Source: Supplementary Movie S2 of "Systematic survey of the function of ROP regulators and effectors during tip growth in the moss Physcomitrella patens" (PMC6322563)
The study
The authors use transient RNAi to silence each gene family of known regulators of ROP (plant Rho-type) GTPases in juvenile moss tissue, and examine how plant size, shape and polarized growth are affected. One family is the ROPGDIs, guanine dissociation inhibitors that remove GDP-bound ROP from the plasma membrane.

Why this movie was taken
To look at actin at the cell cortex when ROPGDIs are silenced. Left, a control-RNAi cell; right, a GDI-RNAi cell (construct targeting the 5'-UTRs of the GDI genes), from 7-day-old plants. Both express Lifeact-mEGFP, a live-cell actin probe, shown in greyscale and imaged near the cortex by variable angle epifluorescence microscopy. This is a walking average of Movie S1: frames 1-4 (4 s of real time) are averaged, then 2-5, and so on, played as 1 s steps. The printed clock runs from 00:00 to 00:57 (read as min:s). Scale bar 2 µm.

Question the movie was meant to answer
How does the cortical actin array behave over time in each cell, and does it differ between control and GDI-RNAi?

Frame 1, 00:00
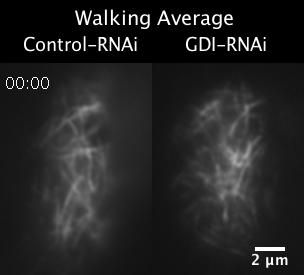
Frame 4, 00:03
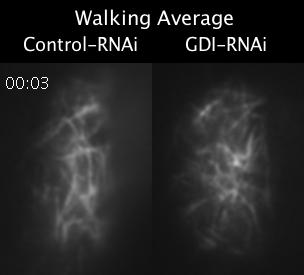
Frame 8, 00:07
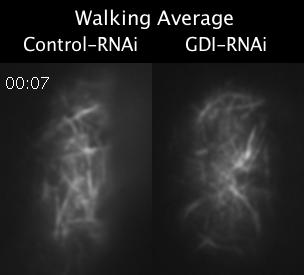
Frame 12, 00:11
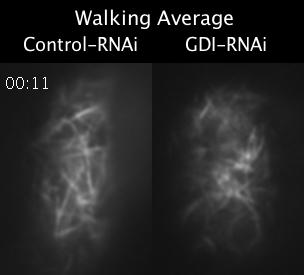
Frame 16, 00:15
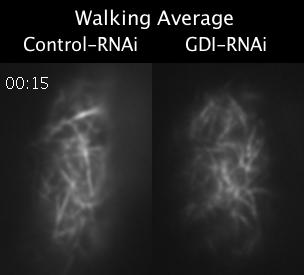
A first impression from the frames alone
The control may keep a long-lived actin class that the GDI-RNAi cell largely lacks, beyond a uniform change in speed. Frames show that mesh between the main strands is replaced within about 4-5 s in both cells, but the control also keeps an upper bundle, a lower-left strand and parts of the right strand. The notes' correlations fit this. Control: 0.84 at 4 s, 0.68 at 10 s, half at about 30 s. A single exponential through the 4 s value predicts about 0.65 at 10 s but only about 0.27 at 30 s, so there is a slow tail. GDI-RNAi: 0.63 at 4 s predicts about 0.32 at 10 s and half at about 6 s, close to the measured 0.36 and 6 s. Early rates therefore differ less than threefold, while half-times differ about fivefold. Inference: GDI silencing may reduce stabilised or anchored bundles as well as, or instead of, speeding turnover everywhere. The faster dynamics are already in the movie legend; the two-population reading is the new part. A static intensity envelope could also create a tail, and there is one cell per condition.

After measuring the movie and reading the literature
Long-lived control actin, but no proven separate class
In the single pair of moss cells filmed, actin strands under the cell surface last several times longer in the control than in the GDI-silenced cell, but the film cannot tell an overall change of pace from the loss of a special long-lived set of strands.

What the film cannot do comes first: it has one control and one GDI-RNAi cell, and Movie S1 is the same pair. The deciding test, per-cell decays for the 11 and 14 cells, cannot be run from the published files.

The first reader saw long-lived strands in the control and proposed that GDI silencing removes a stable class of actin. The strands are there. In unaveraged Movie S1 two persist for essentially 61 s, and ridge runs of at least 30 s cover 9.4% of the control array against 2.1% in GDI-RNAi, which still has a strand of about 40 s. The tail is not an illumination envelope: after filtering and local normalisation the 30-s correlation is 0.34 against 0.12, with shifted nulls at or below zero.

The argument for two classes fails at one step. It took GDI-RNAi decay as a single exponential, but that predicts 0.03 at 30 s where 0.20 is measured. When both curves are non-exponential, early rates and half-times cannot separate pace from composition.

A single change of pace fits much of this pair. Control at 5, 10, 20, 30 and 40 s gives 0.59, 0.49, 0.38, 0.34 and 0.27; GDI-RNAi at 1, 2, 4, 6 and 8 s gives 0.64, 0.53, 0.40, 0.32 and 0.26, and pixel occupancy matches after the same rescaling. Scaling also wins in all four half-movie pairings. Early rates differ too, so unchanged mesh plus static strands is not enough.

Several measurements go against a pure change of pace. Across ten filter settings an offset fits the whole movie as well as scaling. In the lower third, and with eroded masks, it fits better. Bright ridges need a factor of 4.4, but mid and dim ridges need over 8. That excess is in dimmer ridges, not the bundles the reader named. Control persistence is also slightly patchy. General slowing plus a few anchored strands is therefore nearly as likely as slowing alone.

In the paper, Fig. 4B plots the faster decay and the control plateau for 11 and 14 cells. There the means differ by nearly a constant and scale poorly, which favours the reader, but control cells vary widely and the background handling is not given. Stable bundles beside dynamic filaments are known in plant cortex. What is seen is the paper's own result; a separate stable class lost on GDI silencing, and its cause, remain untested.

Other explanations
1. Slowing plus a few anchored strands (~35%). FOR: strands lasting 61 s, patchiness, class-dependent scale and lower-third offset. AGAINST: rescaled occupancy already matches without them; excess persistence is not in the brightest ridges.
2. Stable class lost at unchanged mesh speed (~10% for this pair; ~30% as a contributor across cells). FOR: Fig. 4B means differ by nearly a constant (control = 0.88 GDI + 0.12, rms 0.0044); joint fit 0.0025 v 0.011 for scaling, and fitted rates 0.159 v 0.147 per s. AGAINST in the movie: early rates differ, and the control stays slower after equal-area removal of the 28% most persistent pixels (0.45 v 0.29 at 4 s).
3. Static envelope, haze or display artefact (<5% for the movie): tail survives filtering and normalisation. Uneven background could still feed the Fig. 4B offset; Methods give no background step, only 'as described by Vidali et al. 2010'.
4. Cell-to-cell variation rather than genotype (~10% as the main cause in this pair; not separable with n = 1). From Fig. 4B bars read by eye, Welch t is 1.4-1.6 up to 20 s and 2.1 at 30 s; control SD at 30 s ~0.17 v ~0.05.
5. Lateral sliding instead of turnover (<5%): 3-5 px tolerance raises both cells and leaves the gap.

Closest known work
Nearest: PMC6322563, opened: same cells, same faster-dynamics conclusion and the plotted plateau. Left as new: only the unproven reading of the plateau as a stable component.
It cites Burkart et al. 2015 for increased cortical actin dynamics after ROP silencing in moss; not found in PMC, known only through citation.
PMC3426786, opened in passages: plant cortex has dynamic fine filaments and more stable bundles; not GDI.
PMC5368923, opened in passages: Arabidopsis fh1 lifetime difference attributed to long-lived stable bundles; similar reading, other gene, organism and direction.
PMC12995933, opened in passages: same correlation method, with background subtraction and normalisation to first lag; RIC4 overexpression stabilises actin in Arabidopsis.
PMC2684639, PMC13280191, PMC10813580, PMC12630451, PMC10625565, opened in passages: no test of stable cortical actin after GDI loss found there.

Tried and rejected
Rejected: static envelope as the source of the tail; drift, saturation, bleaching; tail confined to bright bundles; small lateral sliding. Not used: free-amplitude time scaling, which is degenerate. My own first conclusion, that one time scale settles the matter, was narrowed: filters give a tie, and ridge classes and regions need different scales. Excluding persistent pixels is circular, so equal area was removed in both cells.

